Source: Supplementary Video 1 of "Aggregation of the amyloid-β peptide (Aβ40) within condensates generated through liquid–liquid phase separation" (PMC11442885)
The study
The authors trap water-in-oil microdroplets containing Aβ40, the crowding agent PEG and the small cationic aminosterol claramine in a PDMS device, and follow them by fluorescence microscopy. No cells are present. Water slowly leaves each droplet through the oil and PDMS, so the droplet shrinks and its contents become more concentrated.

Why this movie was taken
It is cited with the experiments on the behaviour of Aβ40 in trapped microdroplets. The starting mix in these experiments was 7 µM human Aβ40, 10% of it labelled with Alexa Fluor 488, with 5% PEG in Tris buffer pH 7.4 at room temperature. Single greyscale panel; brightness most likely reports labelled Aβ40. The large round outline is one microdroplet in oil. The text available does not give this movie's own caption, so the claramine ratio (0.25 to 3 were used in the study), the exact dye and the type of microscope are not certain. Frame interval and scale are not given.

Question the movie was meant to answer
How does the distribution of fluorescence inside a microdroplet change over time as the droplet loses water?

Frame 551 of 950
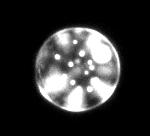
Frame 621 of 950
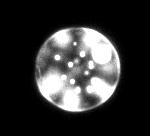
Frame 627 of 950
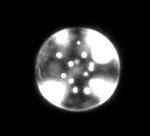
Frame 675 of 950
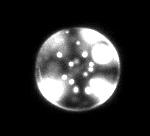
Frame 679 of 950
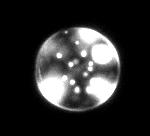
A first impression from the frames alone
The barrier to fusion seems to disappear at about the same time in two separate groups of foci. Seen: the close pair necks near frames 569-627, parts again and stays two bodies. The lower-left foci line up in contact from about frame 759 without rounding. Then, within about the same 50-80 frames (roughly 867-949), both groups merge, and the trio goes from lobed (894) to round (921). Known: coalescence has a slow film-drainage or rupture step, then a relaxation step set by viscosity over surface tension. Inference: relaxation is much shorter than the wait, so high viscosity alone does not explain the delay. Near-simultaneous release at two sites hints at a droplet-wide change, such as loss of an adsorbed claramine or peptide layer, falling surface charge, or the dilute phase dropping below a threshold. With only two events, coincidence or changing flow is quite possible.

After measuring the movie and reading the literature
Two bead groups merge slowly, without clear barrier
Two groups of protein-rich beads in one shrinking droplet close up at about the same time, but they do so gradually, one pair was visibly apart just before, and other beads that look in contact stay unmerged, so a droplet-wide loss of a fusion barrier is not supported.

Two tests the claim needs could not be run: whether the foci truly touch in depth, and whether fusion becomes likelier with age. This is one saturated two-dimensional plane of one droplet with a handful of events.

What is seen: peptide-rich condensates drift and merge in the drying droplet. Both named groups (2 of 2) close within overlapping windows. Fitted distances start to fall at frame 821 for the pair and at 841 and 853 for the trio, levelling off at 919, 899 and 907. The trio goes from aspect ratio 2.3-2.4 to 1.06 and ends as one round body. The pair becomes compact, but its fusion is not proven: at 615-621 it had already overlapped, with nearly the same area, and then parted across abrupt image changes at 623-627. Foci that overlap and part are probably at different depths.

The barrier reading is not supported. First, the pair was not held in contact; at 779-815 it was about 6 px apart with a dip between. What starts at 821 is approach. Second, none of 3 distances drops suddenly; they fall over 54-98 frames, comparable with the trio's apparent wait, so relaxation is not shown to be much faster than waiting. Third, of three groups in apparent contact, only the trio fuses: the lower-right body stays lobed to 949, and a bump on the upper-right disc remains distinct. 

Some measurements go the other way. All 3 onsets lie within 32 frames. The trio holds its shape for about 60-80 frames first, so a real delay there is possible. And 11 of 21 distances among other foci and group centres shrink by more than 0.5 px in the same period, by up to 3.6 px, while the rest do not and some grow. A shared movement is therefore a live rival, though not a uniform contraction. Background brightness shows no step, but this channel cannot report surface charge or claramine.

Video 2, the only other movie, shows no concerted fusion by eye, and one elongated body stays unrounded; it is a weak test.

The paper, all five figures of which were opened, presents this movie as ripening and coalescence, shows necking and merging in Fig. 2D and a falling count in Fig. 2E. Supplementary images could not be displayed. Nearest related work covers slowed or arrested fusion and possible charge stabilisation, none a late simultaneous release.

Inferred: drift plus gradual coalescence with coincident timing, about 70%, with projection contributing; droplet-wide barrier loss, about 6% or less. Unsaturated confocal stacks with many replicate pairs would decide it.

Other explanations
1. Projection / different depths: about 45% as a contributor, especially for the pair. For: the pair overlapped to 2.6 px and parted, and overlap and final state have nearly the same area (36 versus 34-35 px), so area does not separate fusion from overlap. Against: the trio ends round and stays so, 47-55 px against 54-61 px expected for fusion from fitted radii and about 35 px for its largest member alone (inferred from fits).
2. Droplet-wide loss of an interfacial barrier (adsorbed layer, charge, dilute-phase threshold): about 6%. For: onsets within 32 frames. Against: pair not in contact first; no step; lower-right lobes and upper-right bump do not fuse; flat background. No charge or claramine readout, so not tested directly.
3. Shared flow or movement of several foci: about 20%. For: 11 of 21 distances shrink, T and S move by 2-3.6 px relative to others. Against: not a uniform contraction (10 of 21 do not shrink by that much); pair-centre to trio-centre distance is 26.1 then 26.5 px.
4. Growth by ripening closing gaps: under 5%; UL shrinks 17 to 14 px and C 19 to 14 px.
5. Slowed fusion from viscosity or gelation: compatible, not measured. One lower-right double body kept aspect ratio 1.3-1.5 over 273-417, though its area rose and its surroundings brightened; the trio's third focus stayed oval (mostly 1.2-1.3) over 627-719.

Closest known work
Nearest: PMC11442885 (source, opened), same system and same movie, reports coalescence. Left as new: only that 2 groups in 1 droplet close within overlapping windows, which carries no shown mechanism.
PMC8924231 (opened, passages): simulations where coalescence time competes with maturation; ageing hinders fusion; no synchrony.
PMC11788481 (opened, passages): simulations of metastable many-droplet states and fusion; no experiment on this peptide.
PMC11053090 (opened, passages): measures condensate surface charge and suggests it may resist fusion; no release in time.
PMC9357037 (opened, passages): alpha-synuclein coacervates whose fusion becomes arrested with time; opposite direction.
PMC8316449 (opened, only the abstract passage returned): surfactant-like clients keep droplets separate in simulation; would fit a claramine layer, untested here.
No paper found on simultaneous late release of fusion, from few searches.

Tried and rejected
Area as a fusion test: failed for the pair, since its reversible overlap at 615-621 gave about the same area as its final state. Neck brightness: useless under about 5 px because of clipping and blur. One- versus two-disc residuals: two-disc is only slightly better after 900 (40.0 against 42.1 at 923), so no proof of fusion. My earlier statement that other distances do not contract in step was too strong: 11 of 21 shrink by more than 0.5 px. Splices: no duplicated frames; abrupt changes at 225, 413, 461, 623-627, 677, 721-723, none in 841-949. Focus shift at 841-921: UL, C, UR and S sizes steady within a few px. Filled >60 droplet area is unreliable (jumps 4554 to 5355 px at 837-869, with rim brightness); >25 mask gives 87.4 to 86.7 px. First tracking of the Video 2 body failed, redone (with the first point, 424, on a neighbour).  Supplementary images: refused.

